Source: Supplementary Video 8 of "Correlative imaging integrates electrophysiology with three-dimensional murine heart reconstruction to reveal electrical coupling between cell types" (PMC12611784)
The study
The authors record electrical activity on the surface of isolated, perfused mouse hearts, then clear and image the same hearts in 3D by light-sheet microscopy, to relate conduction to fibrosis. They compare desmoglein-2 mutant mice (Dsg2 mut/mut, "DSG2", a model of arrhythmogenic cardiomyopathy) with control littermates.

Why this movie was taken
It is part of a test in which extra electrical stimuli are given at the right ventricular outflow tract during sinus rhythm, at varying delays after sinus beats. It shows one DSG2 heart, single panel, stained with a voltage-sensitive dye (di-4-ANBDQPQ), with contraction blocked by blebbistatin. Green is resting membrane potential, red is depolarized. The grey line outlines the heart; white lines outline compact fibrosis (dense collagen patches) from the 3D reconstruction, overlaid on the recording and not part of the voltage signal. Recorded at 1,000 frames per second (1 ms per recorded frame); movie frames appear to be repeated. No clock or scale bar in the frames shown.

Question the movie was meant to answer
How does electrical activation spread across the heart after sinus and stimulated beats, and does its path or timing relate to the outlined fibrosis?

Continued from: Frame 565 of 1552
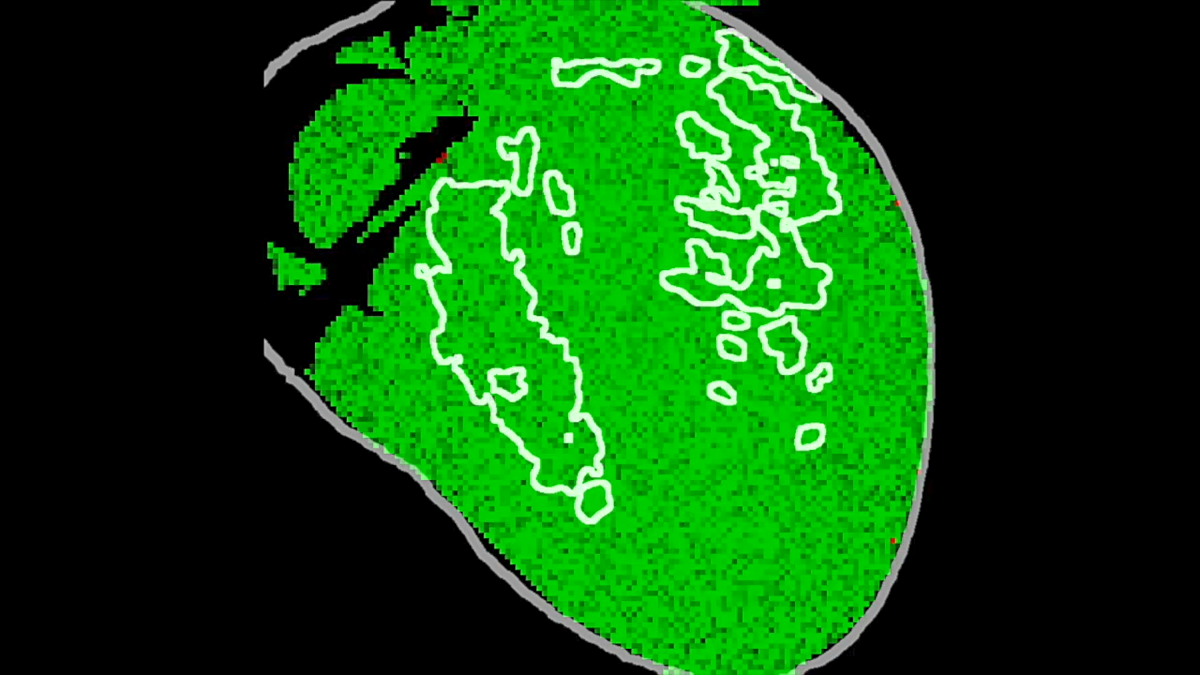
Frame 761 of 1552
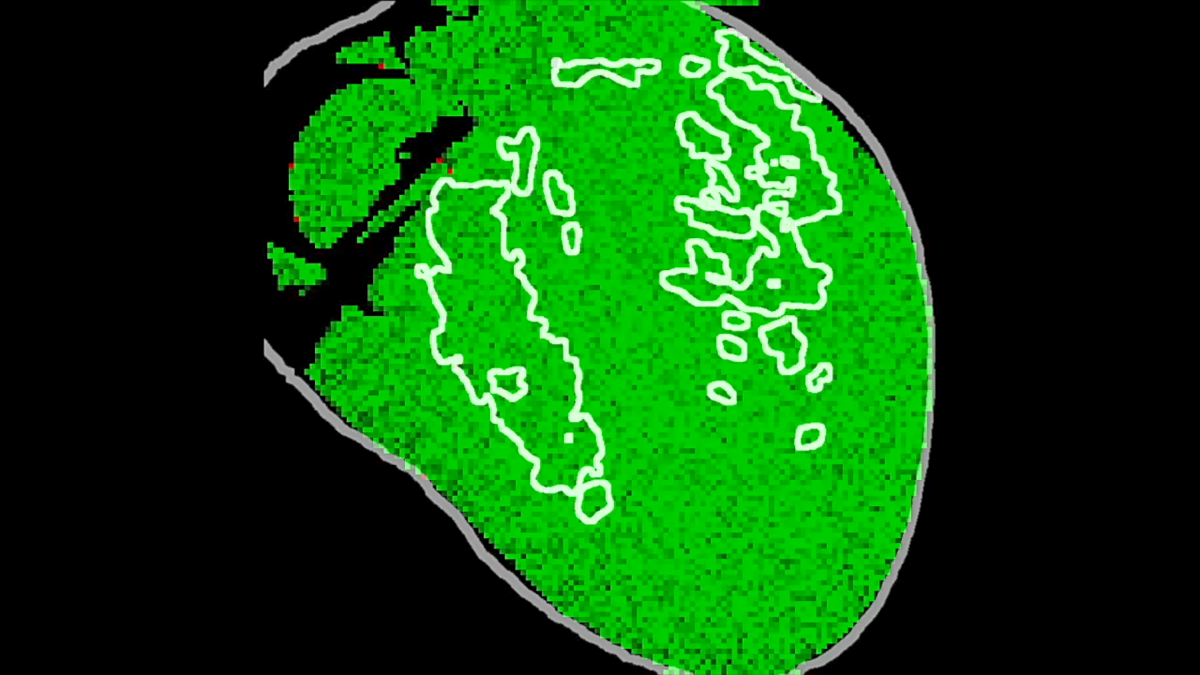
The ventricles stay in electrical diastole, with no third beat and no steady drift in the di-4-ANBDQPQ signal. Inward-rectifier potassium current probably holds the myocytes near resting potential, and the surviving muscle inside both scar outlines is as stable as its neighbours. No delayed afterdepolarization spreads from a scar or its border, although a small one in a few deep cells could be lost in the pixel noise.

The pause after the second beat is now roughly twice the interval that preceded it. That strengthens the case for a premature, stimulated beat. A full sinus cycle has not been seen, however, so the pause could also reflect a slow sinus rate without any reset or AV nodal block.

A few depolarized pixels appear late on the outer border of the tissue across the basal gap. They are too isolated to count as atrial activation, and the basal-edge pixels also flicker without recruiting neighbours.

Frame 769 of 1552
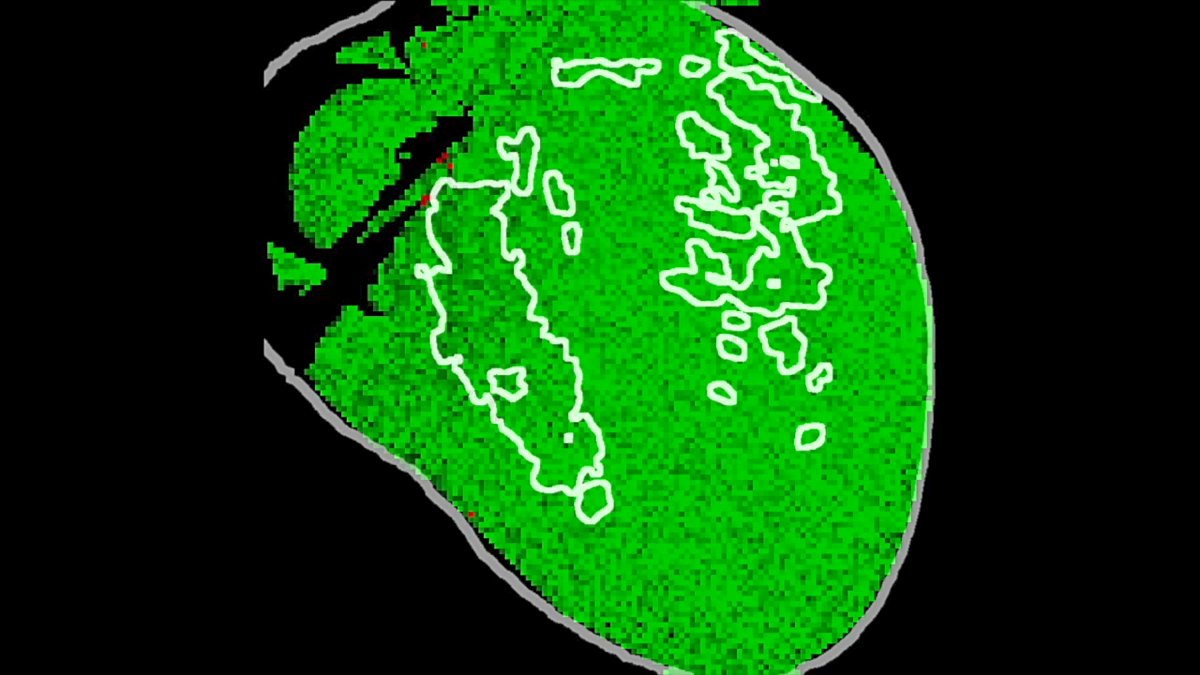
The long pause is probably ending, as myocytes in and beside the upper and middle long scar begin to depolarize. The di-4-ANBDQPQ signal moves faintly away from resting potential there, and more weakly toward the neighbouring ventricular edge, only at the very end of the interval. The shift spans many adjacent pixels and persists into the last frame, so it looks like more than flicker. The broken cluster and the muscle between the scars remain near rest.

The first beat began in this same region, whereas the second became visible first in basal muscle. A repeated starting site suggests the same route, probably His-Purkinje delivery of a sinus impulse, and strengthens the case that the second beat was the stimulated one. A weak signal could again mean deeper layers firing first or an upstroke just beginning. The tissue across the basal gap shows no clear activation beforehand, so atrial origin remains inferred.

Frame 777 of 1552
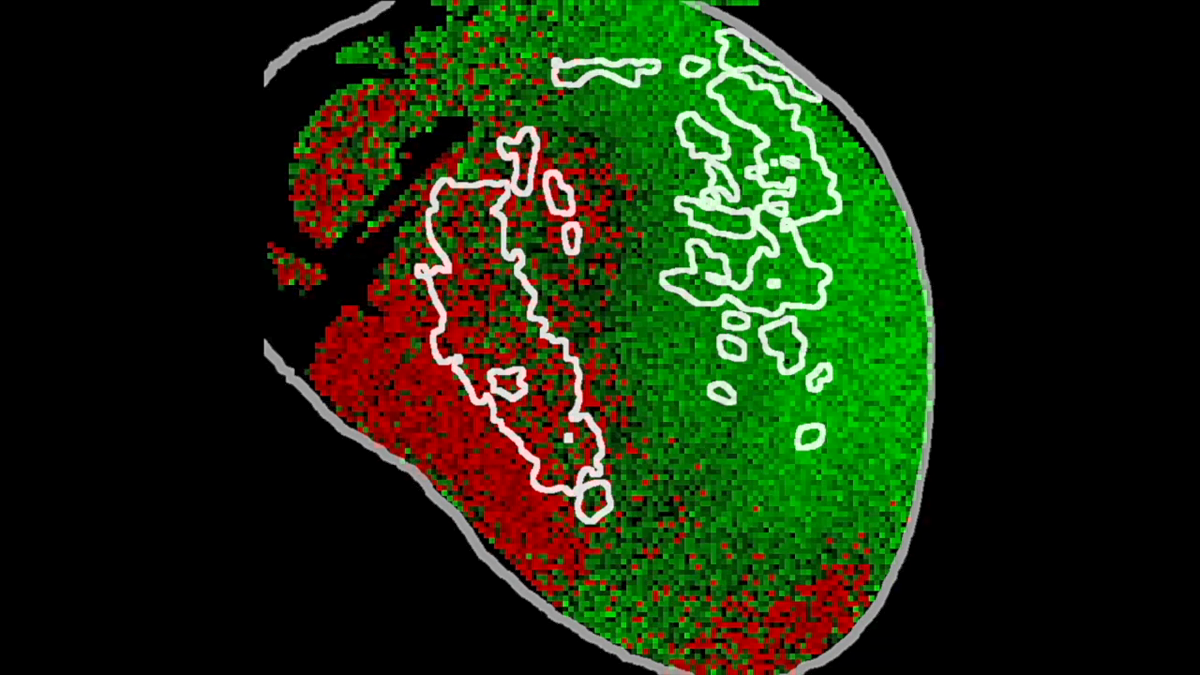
The ventricles fire a third beat that retraces the first, so the long pause ends with what is probably a conducted sinus beat. Myocytes between the long scar and the nearby edge reach strong depolarization first, and the wave then runs along that edge toward the apex. The apex again fires separately, while muscle between the two areas lags and the broken cluster stays mostly near rest. Two early areas recurring at the same places favour fixed Purkinje entry points, which the second beat largely bypassed.

The long scar adds a subtler clue. Myocytes there showed some of the earliest faint shift, yet strong depolarization fills in more slowly than in the lateral muscle, with a step along much of the outline, as in the first beat. The upstroke inside this scar was also slower than around it in the second beat, which arrived from the base, so activation direction alone probably does not explain it. Surviving layers may fire out of step and blur the upstroke. Activation still crosses to the far side, so the scar delays or blurs firing without blocking it.

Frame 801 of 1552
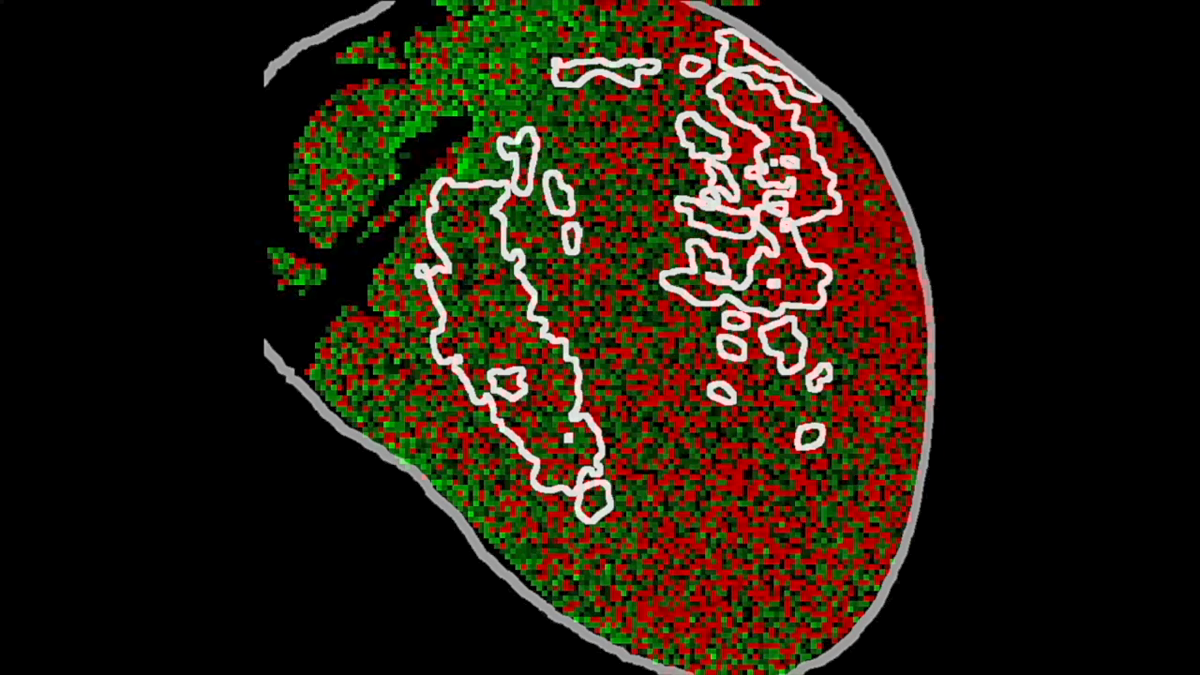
The ventricles complete the third beat along the first beat's path, then start to repolarize. The waves from the long scar side and the apex merge, pass through the broken cluster and close on the same last resting pocket beside the ventricular edge. The front crosses the upper cluster's outline with no obvious hold-up. As the second beat reached this muscle earlier from the base, its lateness here probably reflects distance from the Purkinje entry points more than fixed scar block.

Potassium currents then probably drive the rapid early recovery, which starts on the first-activated side and leaves the late pocket most depolarized. The apex departs from this order: it fires no later than the basal muscle between the scars, yet stays more depolarized. That adds weight to a somewhat longer apical action potential, although differences in signal strength could mimic it. Within the long scar, myocytes reach near-uniform depolarization and recover with their neighbours, so any collagen effect seems limited to the upstroke.

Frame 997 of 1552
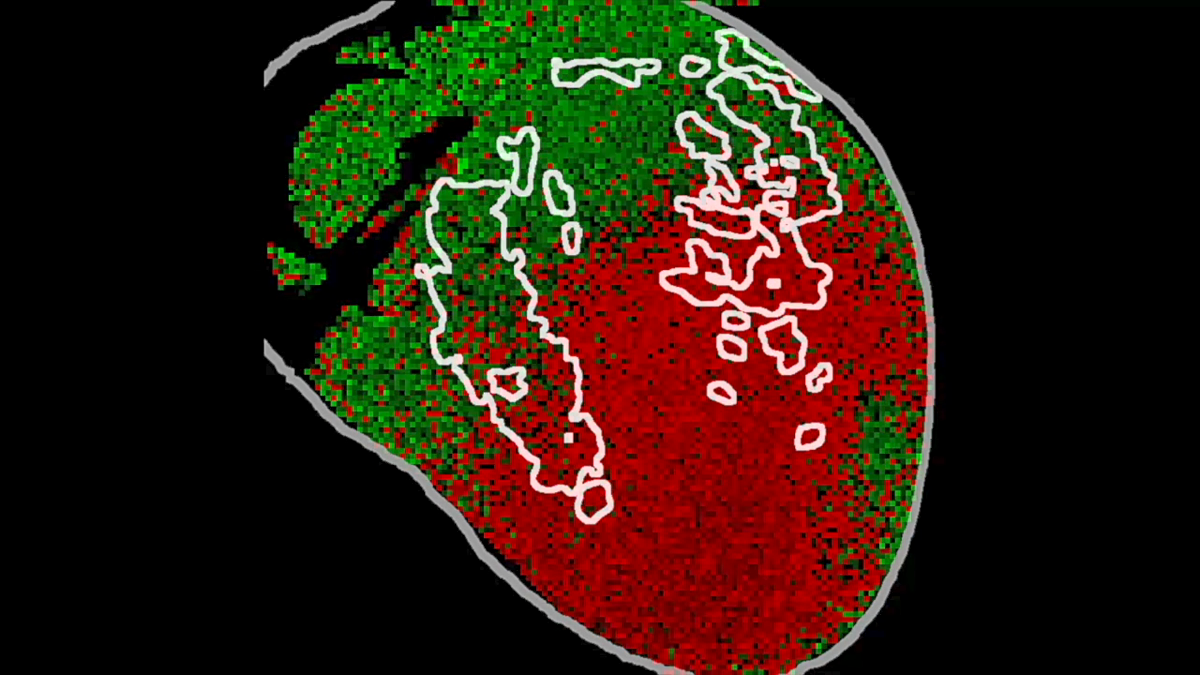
The ventricles enter re-entry, set off by a much earlier wave that is probably another outflow-tract stimulus. It appears weakly in basal muscle and at the basal edge beside the long scar about 35 ms after the third beat began, whereas the second beat followed the first by about 115 ms. The myocytes are still finishing repolarization, so many sodium channels are probably unavailable.

The wave fades as it heads down the muscle between the scars. It creeps instead along both outer flanks, one between the long scar and its edge, the other outside the broken cluster. Muscle between the lower scars then fires, joins both flanks, and carries activation to the apex and back up between the scars to the recovered base. The flanks follow, and the centre fires again about 45 ms after its first firing.

This double loop after one-way block resembles the figure-of-eight re-entry that premature stimuli start in infarcted dog hearts (PMC4533242). The scars flank the shared central path, but uneven recovery could also cause the block. The central patch first appears apart from the flank activity, so the crossing at the lower long scar may run deeper, and a focal source there is not excluded.

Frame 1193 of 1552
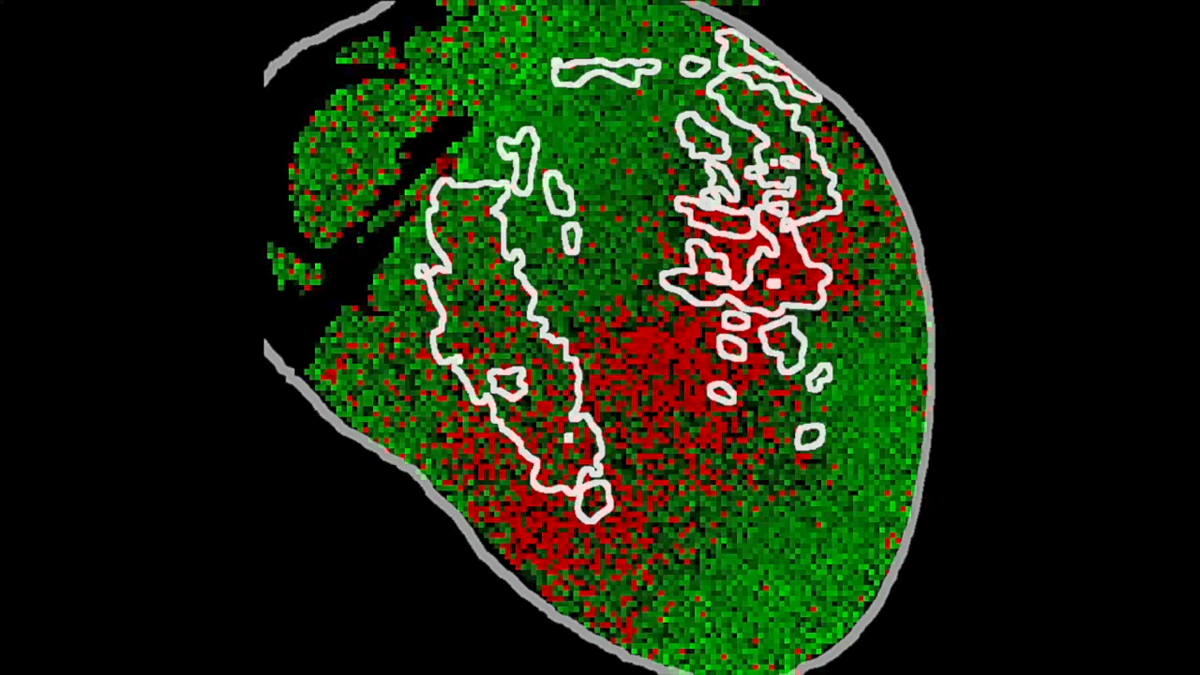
The re-entry sustains itself, as the central wave twice climbs between the scars to the base and activation twice returns along both outer flanks. Each time basal muscle fires while the apex recovers, the flanks follow, and muscle between the lower scars fires again after about 50 ms. That is less than half the gap between the first two beats.

The two loops share a visible path toward the base, which supports a figure-of-eight. An outflow-tract stimulus driving each cycle is unlikely, because the wave reaches basal muscle from the centre. The crossing from the long-scar flank to the central patch is still unresolved, so a deeper link or a focal source under the patch remains possible. Collagen on each side may help keep the flanks and centre electrically apart, but muscle inside both outlines also fires, so refractory myocytes probably form part of the barrier.

The latest wave lags. The apex, which followed the centre by 4-5 ms in the cycle before, stays near rest while the centre and the broken cluster fire. Slower conduction through incompletely recovered myocytes is likely.

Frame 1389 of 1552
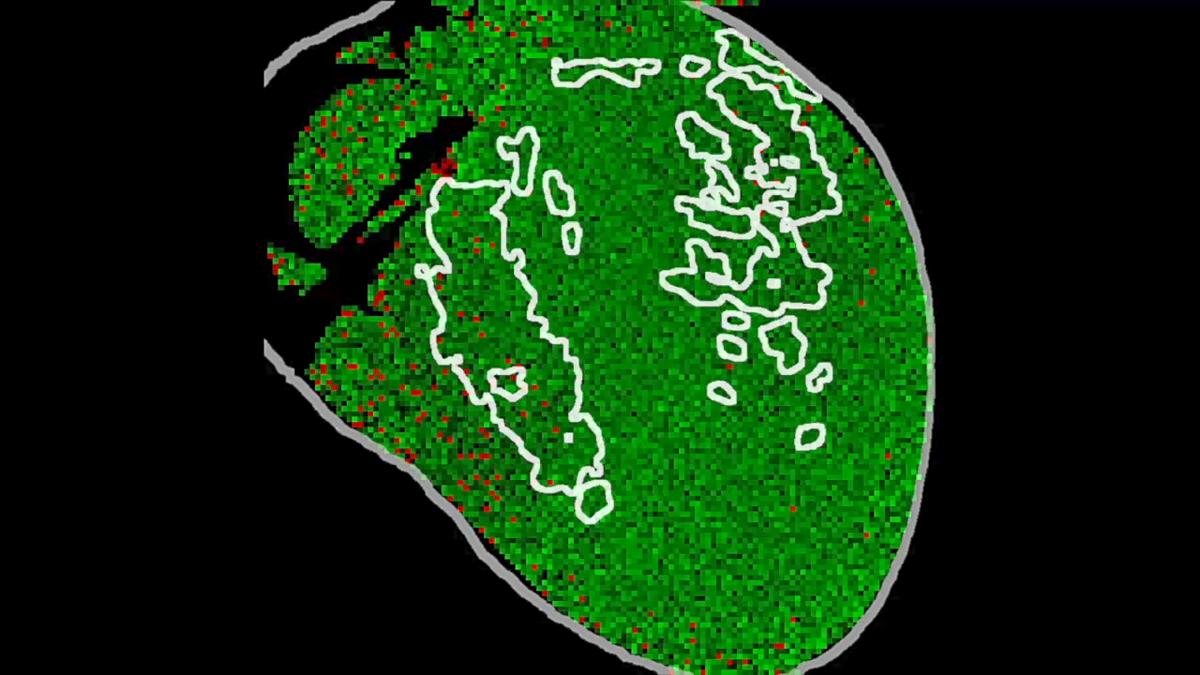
The re-entry loses one of its loops and then weakens. The lagging central wave fires the apex and climbs to the base, and both flanks start again. Activation outside the broken cluster meets ventricular edge still depolarized by that wave and fades, so only the flank beside the long scar carries on. A small patch then fires in recovered muscle near the long scar's lower end and spreads to the base, the cluster and the apex.

The circuit is now probably a single loop around, through or beneath the lower long scar, perhaps along surviving myocytes, though a focal source under the patch remains possible. The crossing also slows: the patch follows the basal edge by about 30 ms, against about 21 ms before, and the cycle lengthens to about 55 ms. The extra time probably lets more sodium channels recover, which may be why this wave depolarizes the central muscle more uniformly.

The edge beside the long scar fires once more, but its signal dwindles on the way to the scar's lower end, and central muscle remains at rest. Conduction may be failing there, although the next central firing is only just due.

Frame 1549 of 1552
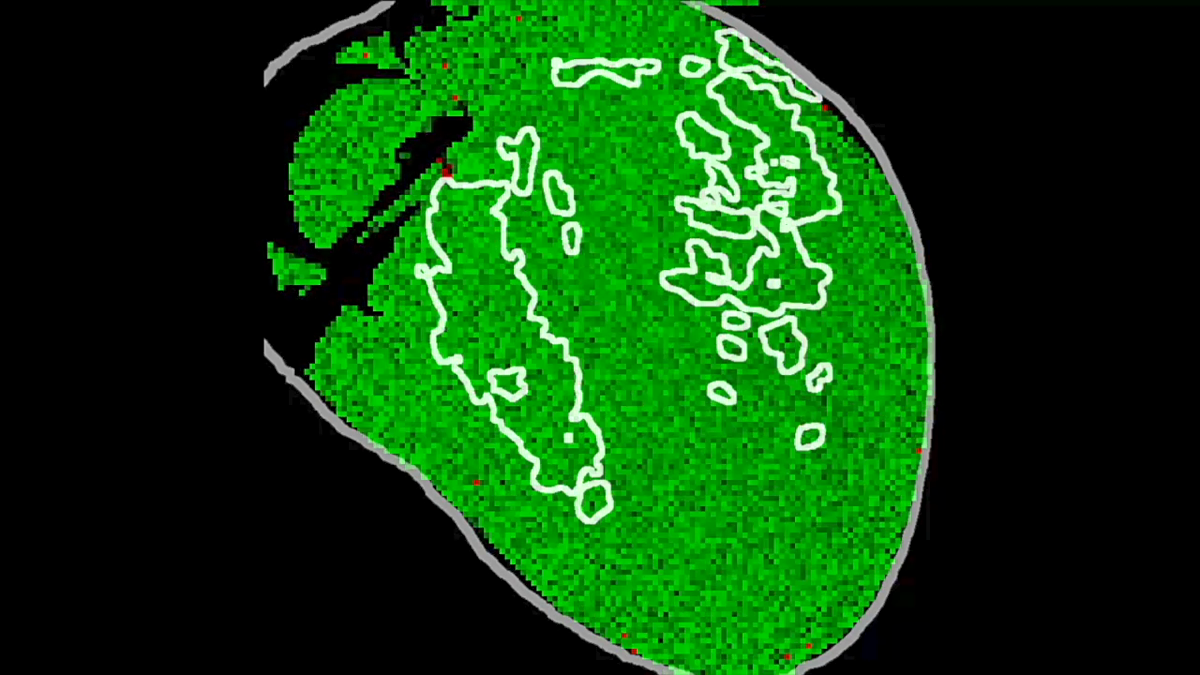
The re-entry stops, and one last wave takes a different path before the ventricles fall quiet. The flank signal beside the long scar dies away and the central patch does not return when due, so the crossing has probably blocked. Basal muscle between the scars then fires, and the wave runs down between them, against the re-entrant direction and through muscle that stopped the early premature wave. A separate area fires at the far ventricular edge near the apex, and the lower flank beside the long scar fires last.

The basal start resembles the second beat's, so another outflow-tract stimulus or a basal focus is possible, and a concealed re-entrant return is not excluded. The separate site near the apex suggests that Purkinje fibres helped. For a moment the centre and both flanks are depolarized together, which would leave no recovered muscle for re-entry to enter.

The base recovers first. The muscle then drifts toward rest for longer than any re-entrant cycle, and no scar-bordering island re-excites its neighbours. The repeated crossing near the lower long scar remains suggestive, but collagen is not shown to anchor the circuit. The recording ends before sinus rhythm can be confirmed.

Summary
Sodium current fires ventricular myocytes, gap junctions pass excitation between them, and potassium currents restore rest. The steady stepping of the wavefront shows each 1 ms recording about twice, so two movie frames are roughly 1 ms. The first beat (frames 41-60) starts between the long scar and the nearby edge and separately at the apex, suggesting a conducted sinus beat entering through Purkinje fibres. A second beat (268-297), about 115 ms later, runs from base to apex in about 14 ms and is probably stimulated. After a long rest, a third beat (768-790) retraces the first. About 35 ms after it began, a much earlier, probably stimulated wave (from about 838) fades between the scars but creeps along both outer flanks. Muscle between the lower scars then fires (895), and the wave climbs back to the base. Central firings recur at about 985, 1081, 1180 and 1291, with cycles lengthening from 45 to 55 ms. One loop, outside the broken cluster, drops out before the last cycle. The circuit then fails, one wave of different path follows (1402-1435), and the tissue drifts toward rest.

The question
The movie largely answers how activation spreads, and partly whether fibrosis matters. Path depends on where and when a beat begins: beats one and three share a path, the second runs from base to apex, and the earliest wave is blocked between the scars and turns back through them. This fits figure-of-eight re-entry, with two flank loops sharing a central path between the two scar regions. Depolarization enters both outlines, so compact collagen is not a complete barrier in this projected signal. In the first three beats the last muscle to fire moves with the path, so distance explains much of that delay. The slower upstroke in the long scar and the repeated crossing near its lower end suggest a link to fibrosis. Uneven recovery after a very early wave could also cause the block. Stimulus timing is not marked, and one heart without a control cannot establish cause.

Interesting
First, each cycle re-enters the centre near the long scar's lower end, as a patch set apart from the flank activity. Surviving myocytes in or beneath the scar could form a slow crossing, or a focal source could lie there. I am fairly confident in the re-entrant pattern, less in the crossing. Transmural electrodes and targeted ablation could separate these.

Second, the long scar's upstroke is roughly a fifth slower than its surroundings in all three early beats, whether activation comes from the side or from the base. The broken cluster shows little such slowing. Surviving layers may fire out of step, although optical averaging and coarse time sampling could contribute. My confidence is moderate. Pacing from several directions, registered to myocyte, collagen and connexin-43 maps, would test it.

Third, the apex stays depolarized longer than basal muscle between the scars in beats one and three, although both fire together: about 17-18 ms against 14 ms to half recovery. The difference nearly vanishes in the second beat, when the base fires first. Part may be regional, and part may depend on the path. Healthy mice have longer left than right ventricular action potentials (PMC7953022), so chamber could matter. Confidence is low. Microelectrodes and pacing from both ends in mutants and littermates would test it.

